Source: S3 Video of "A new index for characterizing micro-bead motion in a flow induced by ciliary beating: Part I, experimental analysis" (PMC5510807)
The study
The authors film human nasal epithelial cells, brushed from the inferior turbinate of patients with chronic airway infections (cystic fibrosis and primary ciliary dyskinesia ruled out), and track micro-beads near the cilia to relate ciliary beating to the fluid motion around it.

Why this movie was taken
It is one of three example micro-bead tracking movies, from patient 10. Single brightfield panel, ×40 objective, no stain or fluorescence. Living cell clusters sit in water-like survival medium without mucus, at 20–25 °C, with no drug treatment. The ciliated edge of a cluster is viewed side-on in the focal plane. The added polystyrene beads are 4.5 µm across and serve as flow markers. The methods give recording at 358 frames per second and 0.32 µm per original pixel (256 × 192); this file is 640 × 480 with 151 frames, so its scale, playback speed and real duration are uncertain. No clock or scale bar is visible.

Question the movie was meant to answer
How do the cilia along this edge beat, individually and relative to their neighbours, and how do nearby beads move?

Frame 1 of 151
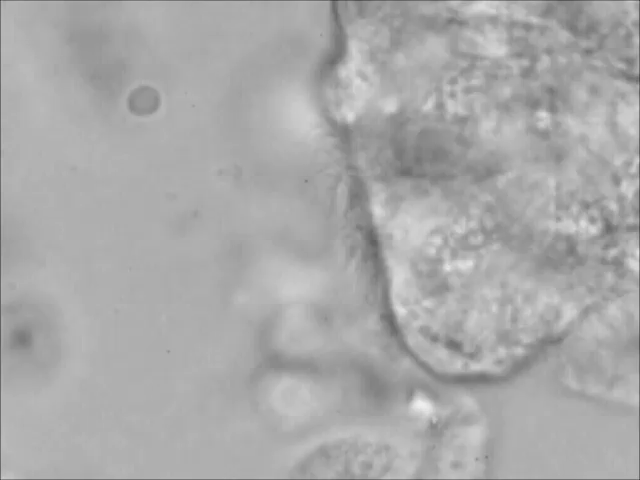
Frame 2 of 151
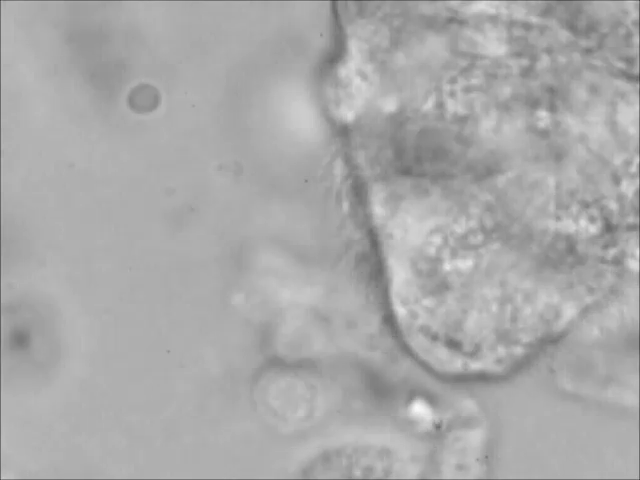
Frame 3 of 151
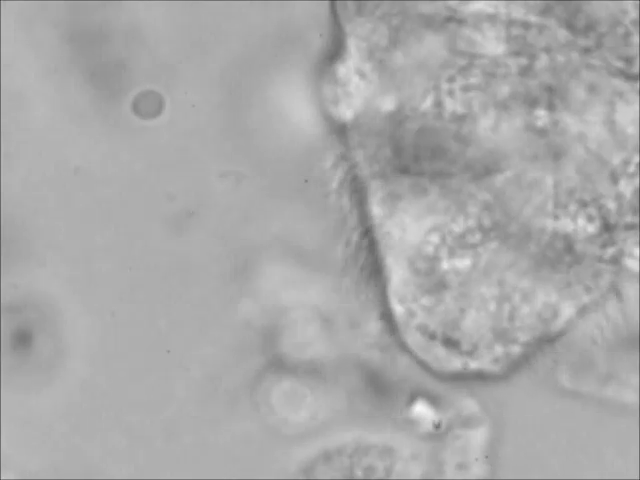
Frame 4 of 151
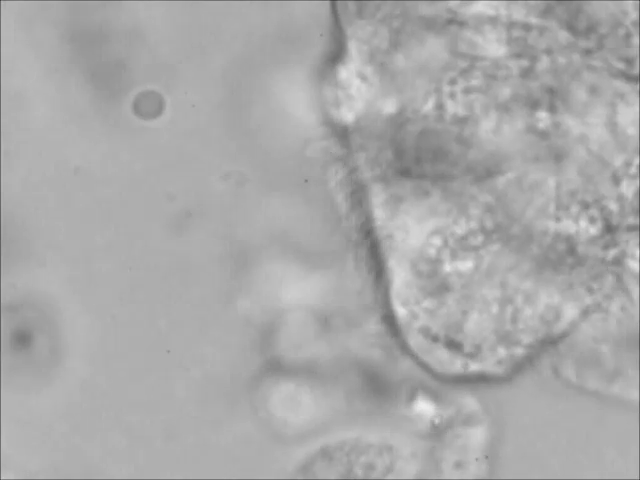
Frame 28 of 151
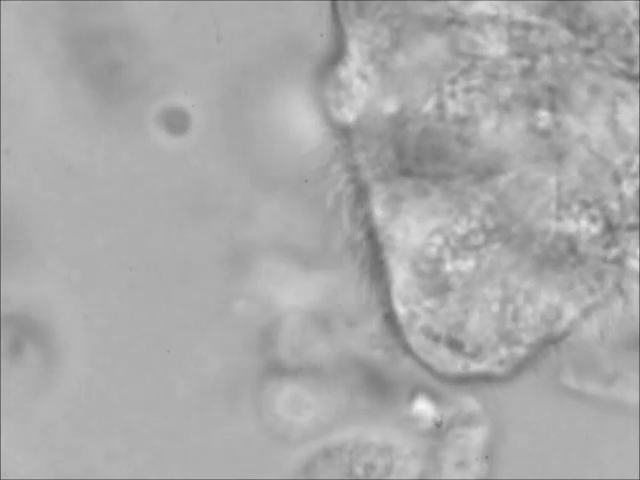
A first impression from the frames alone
The cluster recoils against the fluid at the tipward cilia's rhythm, while the loose cells beyond the tip rock almost opposite to it. Seen: the cluster's granules and border step a few tenths of a micron and return, at about 2.9 frames per cycle. In frames 2-3 this step is opposite to the fluid's. The kymograph shows the refractile body beyond the tip oscillating more strongly than the cluster border along the sampled line, from start to finish. At least one distant blurred body stays still, which argues against camera or stage shake. Established: at negligible inertia, the force cilia exert on fluid is balanced by a reaction on the cells. Inference: a cluster dragging fluid as a rocking wall would move with the fluid, so the opposite motion favours ciliary thrust with recoil against an elastic attachment. The cluster could then act as a gauge of summed ciliary force, and treating it as a fixed wall would bias bead-based measures of the flow. The loose cells could be passive tracers or could carry cilia of their own.

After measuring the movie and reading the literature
A nasal cell cluster rocks with its cilia
In one movie, a clump of human nasal cells rocks as one stiff body by about a quarter of a micron at the beat rhythm of one patch of its cilia, while most of the loose cells nearby swing almost the opposite way and one well-tracked bead moves a quarter cycle out of step.

What could not be tested comes first: no movie has arrested cilia or a clamped cluster, full-rate frames are not available, and neither other movie gives a clear repeat (0 of 2). The motion is shown; its cause is inferred.

Cilia push fluid, and at negligible inertia the fluid pushes back on the cells. The first reader proposed that this reaction rocks the whole cluster. The rocking is real. All 42 interior patches move at one frequency, 2.93 frames per cycle, with phases within 11°; none of 18 open-fluid patches does. One stiff body that translates and turns explains 98% of the motion, about 0.24 µm either side, throughout the movie. Objects in the same frame move in different phases, so stage shake is excluded.

Four of five loose bodies swing nearly opposite to the cluster (181-209°); the fifth holds no phase. The one sharply tracked bead, about 22 µm from the edge, moves 0.31 µm at the same frequency but a quarter cycle away (89°; thirds 82-93°), not opposite. Two blurred tracers give mixed phases: 114° and -69° for x and y of one, -56° and 91° for the other.

A cluster recoiling freely should be half a cycle from a free tracer, and a wall dragging fluid should be in step. A cluster on an elastic hold should be a quarter cycle from the tracer and half a cycle from tethered neighbours, as the bead and four bodies show. This rests on one bead and on unaliased sampling near 30 frames/s (about 10.2 Hz), which is supported but not proved.

The edge is a mosaic of rhythms. Only the tipward stretch, 3 of 10 positions, beats at the cluster's frequency, and it still does after the cluster's motion is removed, so it is true beating. The cluster hardly responds to the other rhythms. But the bead's oscillation does not grow as it nears the tipward cilia, so these are not proved to be the drive; out-of-plane cilia, or cilia on the loose cells, remain possible.

I tested whether rocking corrupts a fixed-line frequency reading. The apparent effect did not beat its null and is not claimed. Bias in mean bead velocity should be small, because a zero-mean 0.24 µm wobble is minor beside distances of microns.

The paper mentions no cluster motion; it marks a fixed edge. Body oscillation at beat frequency is known in algae, spinning of free nasal spheroids is known, and rigid stabilisation of nasal videos is practised. This is one new case of a known kind.

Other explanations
1. Loose cells carry or contact active cilia and push cluster and fluid: larger amplitude (up to 4.5 px), same antiphase; not excluded. About 0.2.
2. Metachronal or 3D geometry makes one bead's quadrature a coincidence, recoil present but elastic hold not shown: supported by the mixed phases of two blurred tracers. About 0.15.
3. Cluster passively dragged by fluid, with aliased sampling reversing time: needs a true 19.7 Hz at 20-25 °C. About 0.08.
4. Free viscous recoil or a rocking wall alone: predict 180° and 0°; bead at 89°. Under 0.05 together.
5. Stage shake: excluded by different phases in the same frame. Codec, upscaling or focus artefact: 42/42 patches rigid at one frequency, 0/18 in open fluid, and persistence through a focus change argue against it. Under 0.03 together.
Cilia of the same cluster out of view are counted within the best explanation; they change the source, not the mechanism.

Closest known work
Nearest opened: PMC8323821 (passages), free Chlamydomonas flagellar apparatus whose basal body oscillates at the beat frequency (21.28 Hz), and which cites cell-body rocking. Same: body oscillation at beat frequency from cilia. Different: free swimmer, not a held tissue cluster with neighbours and tracer phases.
PMC5364668 (passages): nasal spheroids spin under their own cilia and are immobilised for analysis. Steady rotation, not beat-frequency rocking.
PMC4518898 (abstract): rigid stabilisation of nasal-cilia videos before frequency mapping; vibration treated as an artefact, not as recoil.
PMC10394421 (passages): frequency mapping software; nothing found on body motion.
PMC5510807 (source) and PMC5510810 (Part II, passages): fixed or prescribed wall, no recoil.
PMC8187229 (not opened, abstract only): simulated multiciliated swimmer with speed varying over the beat.
Left as new: phase-resolved rigid rocking of one airway cluster relative to its neighbours and one bead. Nine searches found no such report; this is limited to openly licensed papers and title/abstract matching.

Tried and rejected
Fluid simply opposite to cluster: the one sharp bead is in quadrature. Tipward cilia as proven drive: bead amplitude does not rise toward them. Tipward 0.342 line as mere wobble of the image: rejected, it survives stabilisation. Cluster rhythm contaminating the paper's fixed-line frequency: following the cluster moves the whole-line peak from 0.344 to 0.232 or 0.272 at all 5 line offsets, but time-shifted null displacements can cut the share as far (null minimum 0.02-0.20), and without the tipward stretch the effect is clear only on the border itself (0.38 to 0.07, null minimum also 0.07); and local peaks do not change, so I do not claim it. My earlier remark that wobble writes its rhythm onto other cilia is withdrawn. Power-stroke folding: unresolved. S1/S2 phases: unusable. Phase-locking values of 0.98-0.99: inflated by narrow-band smoothing, not counted.

